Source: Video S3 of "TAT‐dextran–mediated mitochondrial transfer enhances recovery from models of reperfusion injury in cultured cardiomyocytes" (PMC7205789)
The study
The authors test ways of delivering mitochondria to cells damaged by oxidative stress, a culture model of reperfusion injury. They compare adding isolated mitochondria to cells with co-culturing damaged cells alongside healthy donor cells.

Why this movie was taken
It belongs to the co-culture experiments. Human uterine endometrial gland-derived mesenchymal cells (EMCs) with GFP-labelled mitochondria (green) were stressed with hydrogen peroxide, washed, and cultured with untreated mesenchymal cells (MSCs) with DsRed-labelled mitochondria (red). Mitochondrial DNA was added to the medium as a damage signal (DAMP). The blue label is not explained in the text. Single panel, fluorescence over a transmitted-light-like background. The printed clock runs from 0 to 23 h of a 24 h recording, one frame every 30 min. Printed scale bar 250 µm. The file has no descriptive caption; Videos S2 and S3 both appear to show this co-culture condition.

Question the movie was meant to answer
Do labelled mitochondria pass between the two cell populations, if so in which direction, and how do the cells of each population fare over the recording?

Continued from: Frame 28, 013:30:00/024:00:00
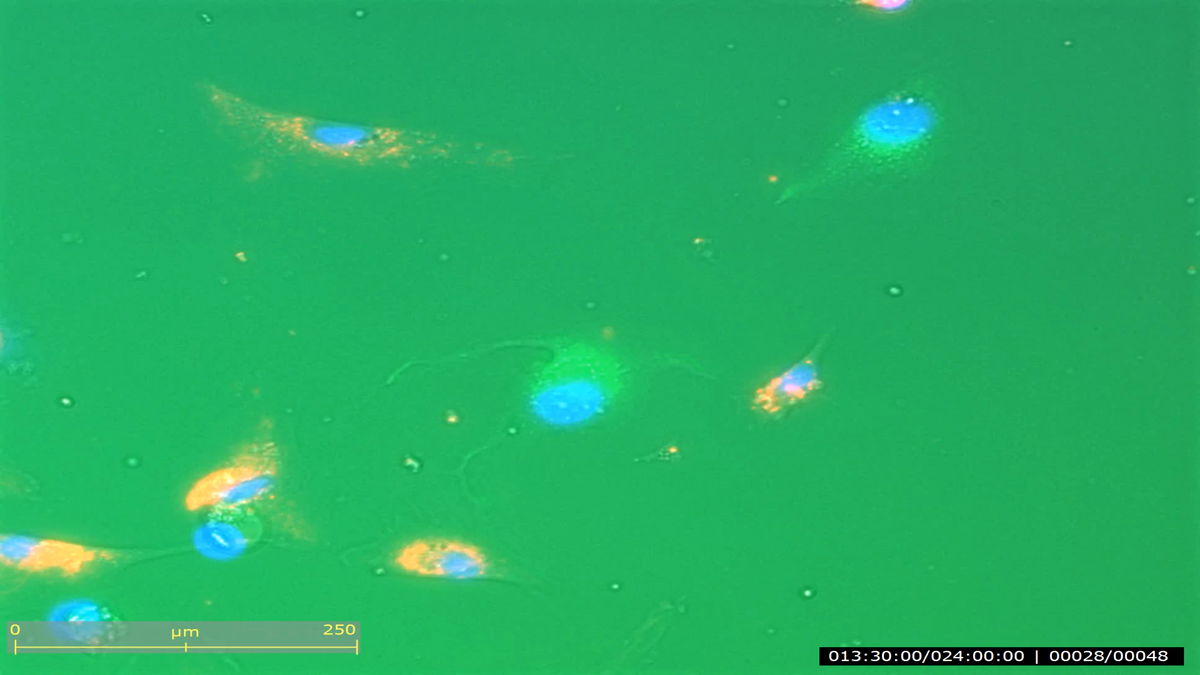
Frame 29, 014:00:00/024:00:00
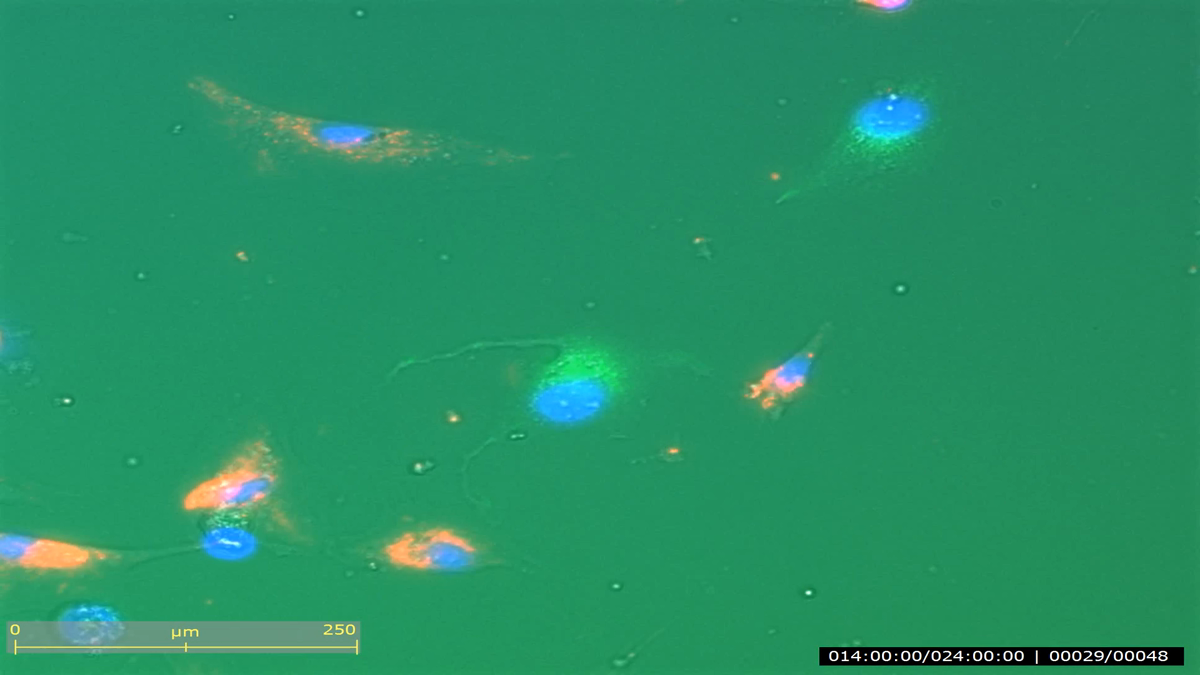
The weak EMC's corpse appears to be shrinking further: the swollen bleb beside its nucleus is no longer visible, having ruptured, collapsed or turned out of view. The nucleus looks flatter, and GFP-bearing clumps still sit between it and the left-hand MSC. That fits a corpse held at a donor's edge, but engulfment is not visible and no GFP is clearly inside the MSC. The other rounded EMC now looks mottled over its nucleus, probably from chromatin breakdown or overlying vesicles, and shows no recovery.

The DsRed particle at the central EMC has gone from its edge, and a faint, blurred one now lies on the opposite side. If it is the same particle, it drifted past; either way no DsRed appears inside, so the uptake I left open gains no support.

The small MSC shifted about 7 µm, partly toward this EMC, mitochondria on that side and a tail on the other, without contact. The lower MSC moved about 10 µm toward the corpse. Both directions could be ordinary wandering. The upper EMC stays spread, its tail tip in place and its nucleus shifting only about 5 µm, so it is alive but nearly stationary.

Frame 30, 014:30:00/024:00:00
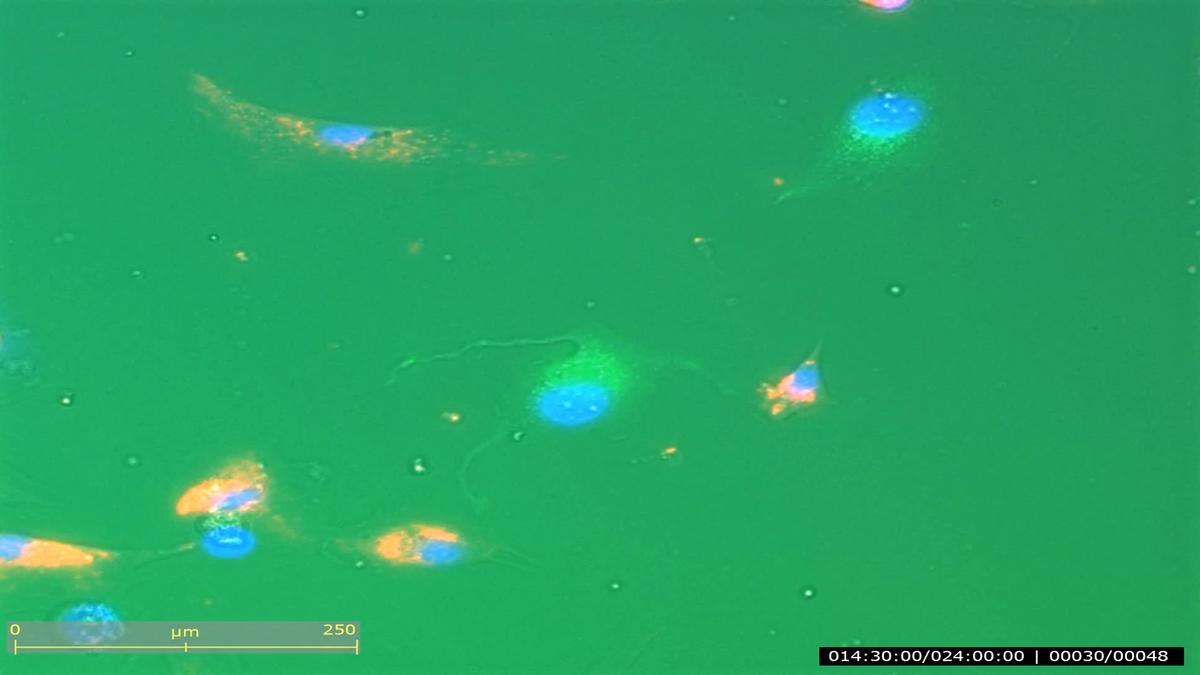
The central EMC is probing toward the small MSC again, while that donor backs away. The EMC's thin process lengthened by roughly 20 µm with its nucleus nearly still, which suggests local cytoskeletal growth rather than whole-cell migration. The MSC's nucleus retreated about 12 µm, undoing last interval's approach, as its body broadened into a triangle with a new adhesive corner. Its mitochondria still face the EMC, so their position did not predict its direction of travel. A gap of about 20 µm remains, and no DsRed is evident in the process.

The left-hand MSC pulled in its far tip, and its nucleus shifted slightly toward the corpse, with the GFP-bearing clumps still at their interface. This fits continued adhesion; engulfment remains unproven. The lower MSC crept about 8 µm toward them, its mitochondria now on both sides of its nucleus.

The blurred DsRed particle beside the central EMC is gone, and a similar one lies well away, favouring drift over uptake. Higher GFP-channel background again prevents judging faint GFP gain.

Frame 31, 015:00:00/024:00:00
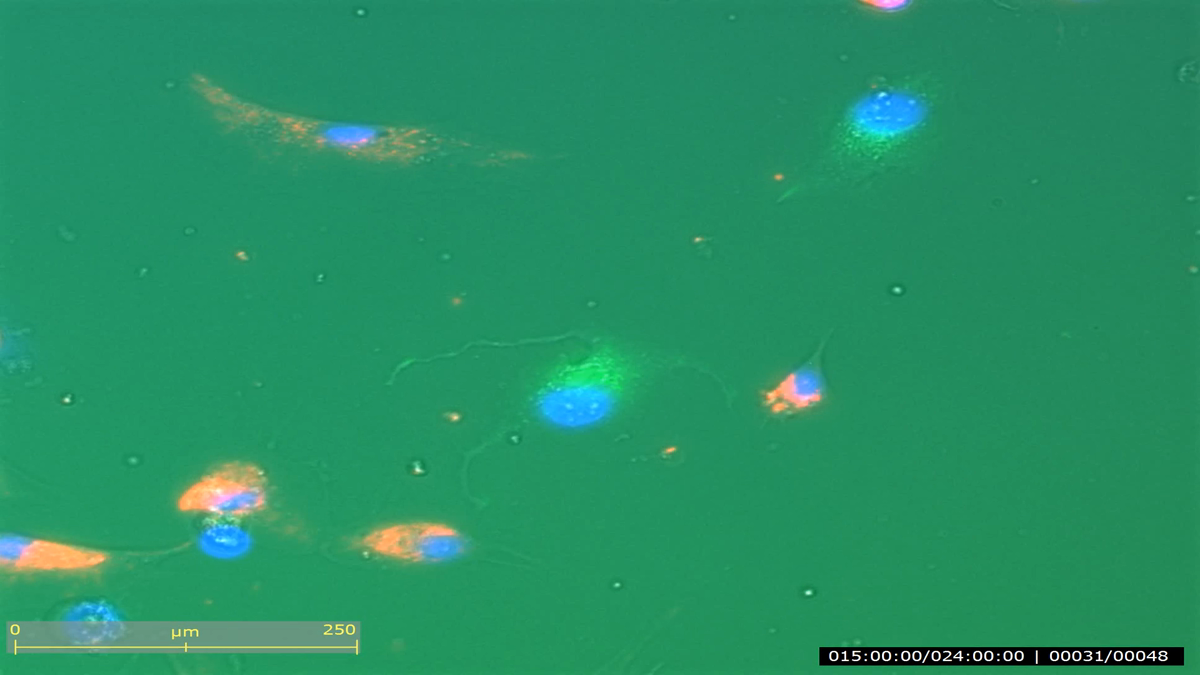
The donors are still reorganising around the corpse, but there is no sign that they take anything from it or give anything to it. The GFP-bearing clumps keep their place between its nucleus and the left-hand MSC, whose nucleus is almost still while its outer edge rounds up. This looks like stable adhesion, not progressing engulfment. The lower-left MSC's process still ends at or beside the corpse, but the DsRed near its tip is less distinct, probably because mitochondria moved back or out of focus; no DsRed appears in the corpse.

The lower MSC's mitochondria have gathered on the side facing the corpse, and its body tapers that way while its nucleus barely moves. Given earlier reversals, this need not predict migration.

The small MSC lost its new corner, so that adhesion was short-lived. The central EMC's process has curved past its former tip without clearly touching it. Lower GFP-channel background explains the EMCs' crisper granules, and both surviving EMCs remain attached.

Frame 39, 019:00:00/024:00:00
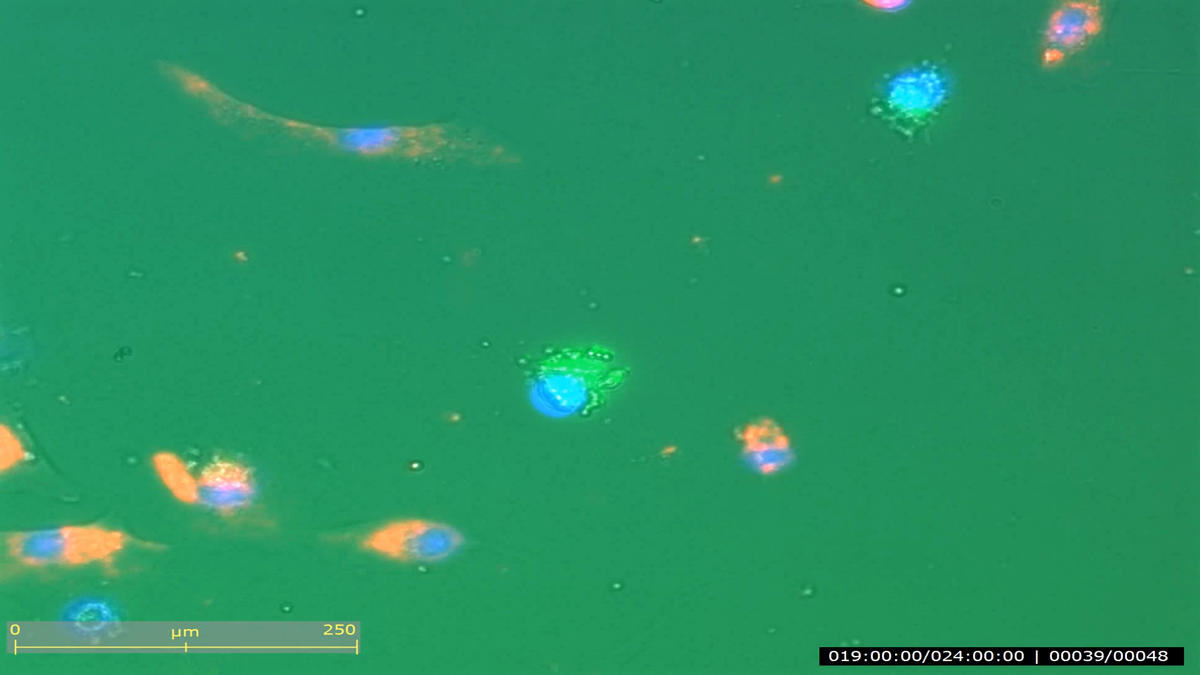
Peroxide-stressed EMCs are dying one by one: all four EMCs followed here have now collapsed, the latest two without visibly gaining DsRed mitochondria. The central EMC's processes became beaded around 15:30, and between 16:00 and 16:30 it withdrew into a blebbed body with a compact, brighter nucleus. The upper EMC stayed spread until 18:30, then retracted its tail and rounded within 30 min, leaving the nearby DsRed particle behind. The staggered timing suggests each cell crosses its own damage threshold; apoptosis is likely. The spindle MSC remains spread, which argues against imaging light alone.

The weak EMC's corpse drew under or over the left-hand MSC by 16:30. The DNA signal of the two nuclei together then fell by about half by 19:00, leaving roughly one donor nucleus's worth, while the central corpse kept most of its own. The corpse's chromatin was probably degraded or released, unless it moved out of focus. DsRed and GFP granules overlap there, which could be engulfment or stacking. The DsRed-rich body re-emerged as a separate oval, weakening my earlier engulfment-or-fusion reading. The small MSC moved about 55 µm but lost its processes, with its DsRed clumped, so it may also be stressed.

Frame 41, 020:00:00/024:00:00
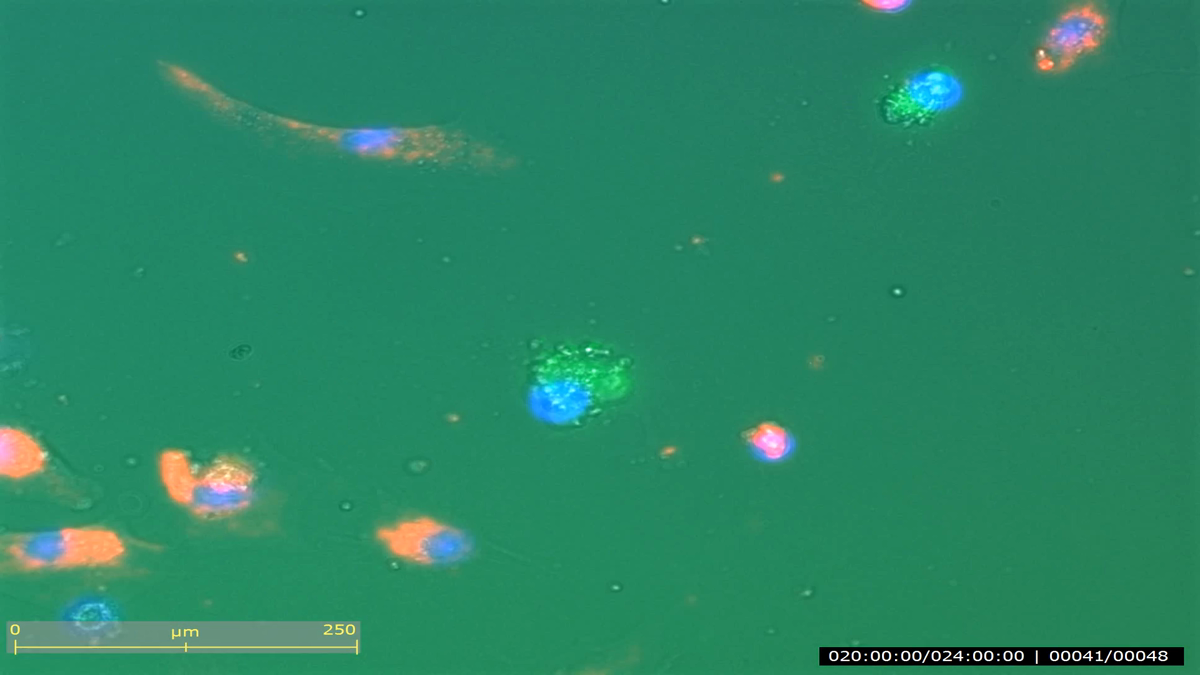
The stressed EMCs show no recovery, and the small MSC, a donor, has now collapsed too. In the upper EMC, the nucleus shifted about 12 µm to one side while its GFP-bearing material stayed behind as a separate clump, an arrangement like that of the central EMC's corpse. The cytoskeleton probably no longer holds nucleus and mitochondria together. The central corpse has broadened into a blistered mass with a rounded, swollen bleb, which could be late membrane failure.

The small MSC shrank to a smooth sphere about 30 µm across, its DsRed packed over the nucleus. This extends its earlier loss of processes and may be death, but it has recovered from rounding before. It now looks like the donor at the field's upper edge, which rounded at 10:00–10:30 and has not re-spread. It touches no EMC, so contact or donation does not explain it.

The lower MSC released its tail and advanced about 10 µm, so it is still contractile. The DsRed-rich body again abuts the corpse–donor cluster, where DsRed and GFP still overlap without proving exchange. The spindle MSC stays spread, and no new transfer is visible.

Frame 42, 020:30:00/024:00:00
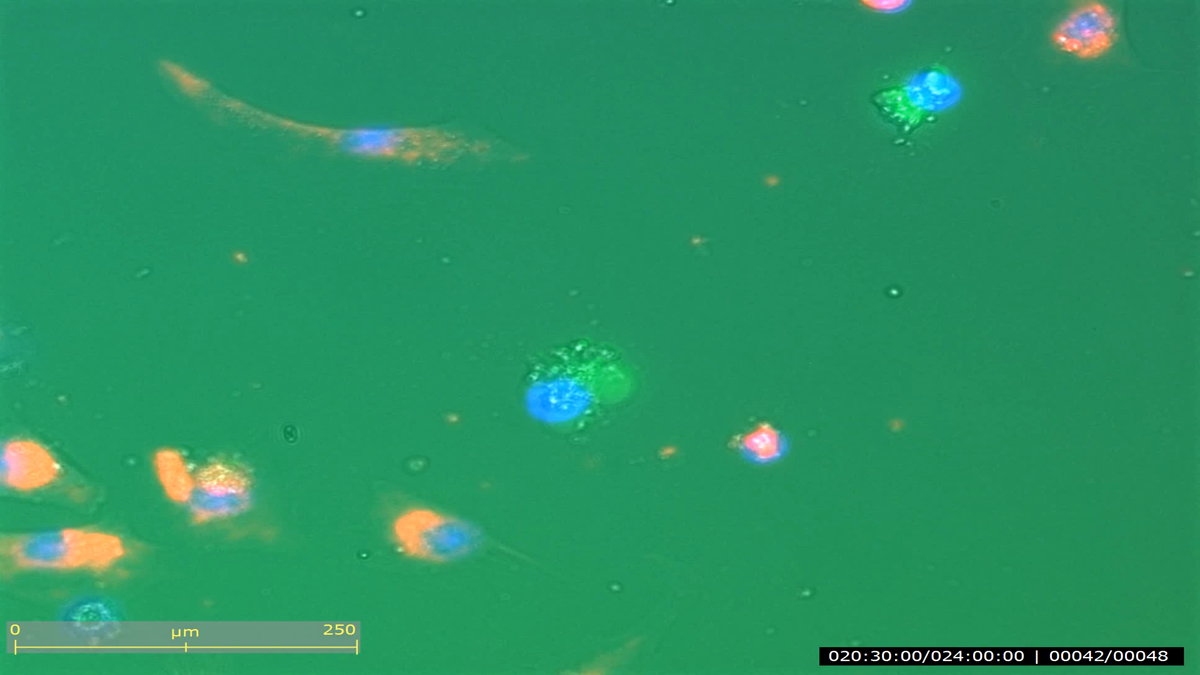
The EMC corpses are probably losing membrane integrity. In the central one, the bleb is now larger and smoother with even GFP, unlike the granular mitochondria beside it. This suggests a swollen, fluid-filled compartment, perhaps holding GFP that has leaked from mitochondria. The corpse's total GFP dropped by nearly a third in this half hour, while the upper corpse's did not fall, so the loss is its own and not bleaching. The upper corpse has a ragged margin with small bodies nearby, so it may be shedding fragments.

The small MSC stays rounded and now has small protrusions at its edge. Those look more like blebs than new adhesions, making death more likely. The upper-right MSC has also pulled in a lobe and rounded, though that could be ordinary contraction.

Other donors remain active: the lower MSC shortened and moved about 7 µm away from the corpse–donor cluster, the spindle MSC stays spread, and the lower-left MSC withdrew its thin process. A left-edge MSC crept about 10 µm inward. The DsRed-rich body still abuts the cluster but keeps a clear outline, with no visible handover.

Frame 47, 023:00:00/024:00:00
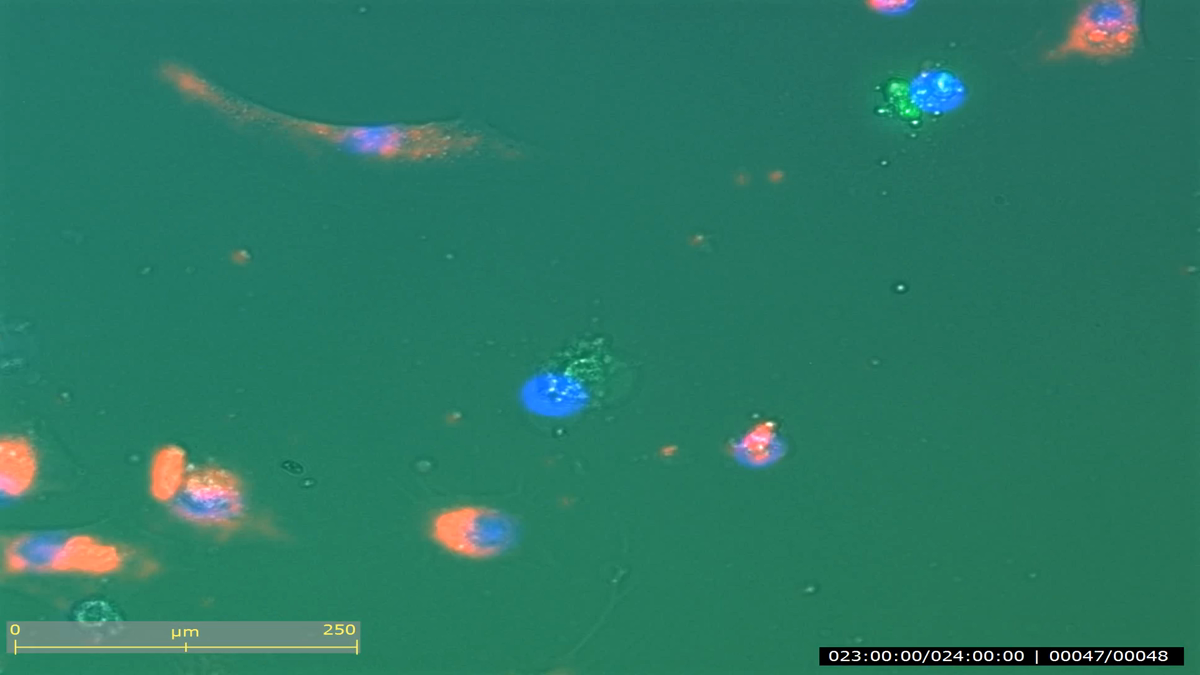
The central EMC's corpse has probably become permeable, as in secondary necrosis. It lost over 90% of its GFP signal since 20:30, most of it by 21:30, and its swollen bleb emptied to a faint outline. The upper corpse kept nearly all its GFP over the same time, and the central one stayed pale at 22:30 when GFP-channel background was high again, so this is probably real loss rather than bleaching or display change. Faint granules remain, and the DNA-bright nucleus persists. By contrast the lower-left corpse lost about 60% of its DNA signal, so its chromatin was probably degraded or released. The upper EMC's clump compacted without recovery.

The small MSC stayed rounded for two and a half more hours, its DsRed breaking into clumps over the nucleus, which strengthens the case for death. The upper-right MSC re-spread, so its earlier rounding was ordinary contraction. The lower MSC moved about 30 µm from the corpse–donor cluster, nucleus leading, after retracting its rear, and is now compact.

The cluster's granules now lie over its nucleus and look less GFP-rich, but lower background confounds that. The DsRed-rich body remains separate. Neither direction of transfer has been shown: the EMCs died without clear DsRed gain, while most donors in view stay attached, though several have drawn in their processes.

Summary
Peroxide-stressed EMCs kept moving and contacting donor MSCs for hours, then died one by one. Early on, both populations migrated by extending processes and releasing anchored tails. At 4:30 the central EMC's thin process reached the small MSC. Tension across this contact apparently shifted the MSC between 4:30 and 8:00, and the two had separated by 9:00. They touched again at 11:30, without visible exchange.

The weakly labelled EMC collapsed at 9:00–9:30, the lower-left EMC at 10:00–10:30, the central one at 16:00–16:30 and the upper one at 18:30–19:00. Each pulled in its processes and rounded, with blebbing in some, which suggests apoptosis after delayed oxidative injury. The central corpse then lost about 80% of its GFP between 19:30 and 21:30, probably because its membrane leaked; the upper corpse kept its GFP.

Most donors remained attached, though several were compact by the end. The small MSC rounded by 20:00 and probably died; an MSC at the field's upper edge rounded at 10:00–10:30 and never re-spread, and another at the left edge was already rounded from 2:00. The left-hand MSC held the weak EMC's corpse and overlapped it from 16:30.

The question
The movie answers this partly: fates are fairly clear, transfer is not. All four EMCs followed collapsed (11:30, 19:00, 23:00), whereas most MSCs stayed attached and a few rounded. With no untreated EMC control, peroxide, mtDNA and culture effects cannot be separated.

No EMC visibly gained DsRed mitochondria, even at contacts (4:30, 8:00, 11:30); at 8:00–9:00 DsRed reached the tip of a donor's process touching the weak EMC, but not beyond. MSC-to-EMC rescue therefore gains no support. The only candidate for EMC-to-MSC transfer is the corpse–donor cluster (16:30–23:00), where GFP and DsRed overlap. That could be engulfment of a dead cell or simple stacking, and does not show that functional mitochondria were donated. Stacking is a real possibility: in Video S2, which appears to show the same condition, a DsRed-labelled MSC overlaps a dead cell for hours and then separates, leaving the corpse and its nucleus intact. Changing GFP-channel background and 30 min sampling could hide small transfers.

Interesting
First, EMCs stayed motile until abrupt collapse at widely different times. This could mean that each crosses its own damage threshold. I am confident of the timing, less so of the cause. Live caspase and membrane-potential reporters, with unstressed EMC and low-light controls, would test it.

Second, the left-hand MSC kept a dying EMC at its edge and later overlapped it, and the DNA signal of the pair then halved by 19:00, leaving one nucleus distinct. The donor may be clearing the corpse, which would deliver mitochondria to lysosomes rather than to its own network. Confidence is low to moderate. Confocal stacks with lysosomal labelling, and blocking phosphatidylserine recognition, would test it.

Third, corpses decayed differently. The lower-left corpse lost about 70% of its DNA signal between 16:30 and 23:00, although no donor visibly covered it, while the central corpse kept its DNA but lost its GFP, and the upper one kept both. DNA may have been degraded or released, perhaps adding to the mtDNA danger signal, although focus or dye loss could contribute. Confidence is moderate for the difference, low for its meaning. Tracking a histone reporter alongside a membrane-impermeant DNA dye, and measuring DNA in the medium, would test it.

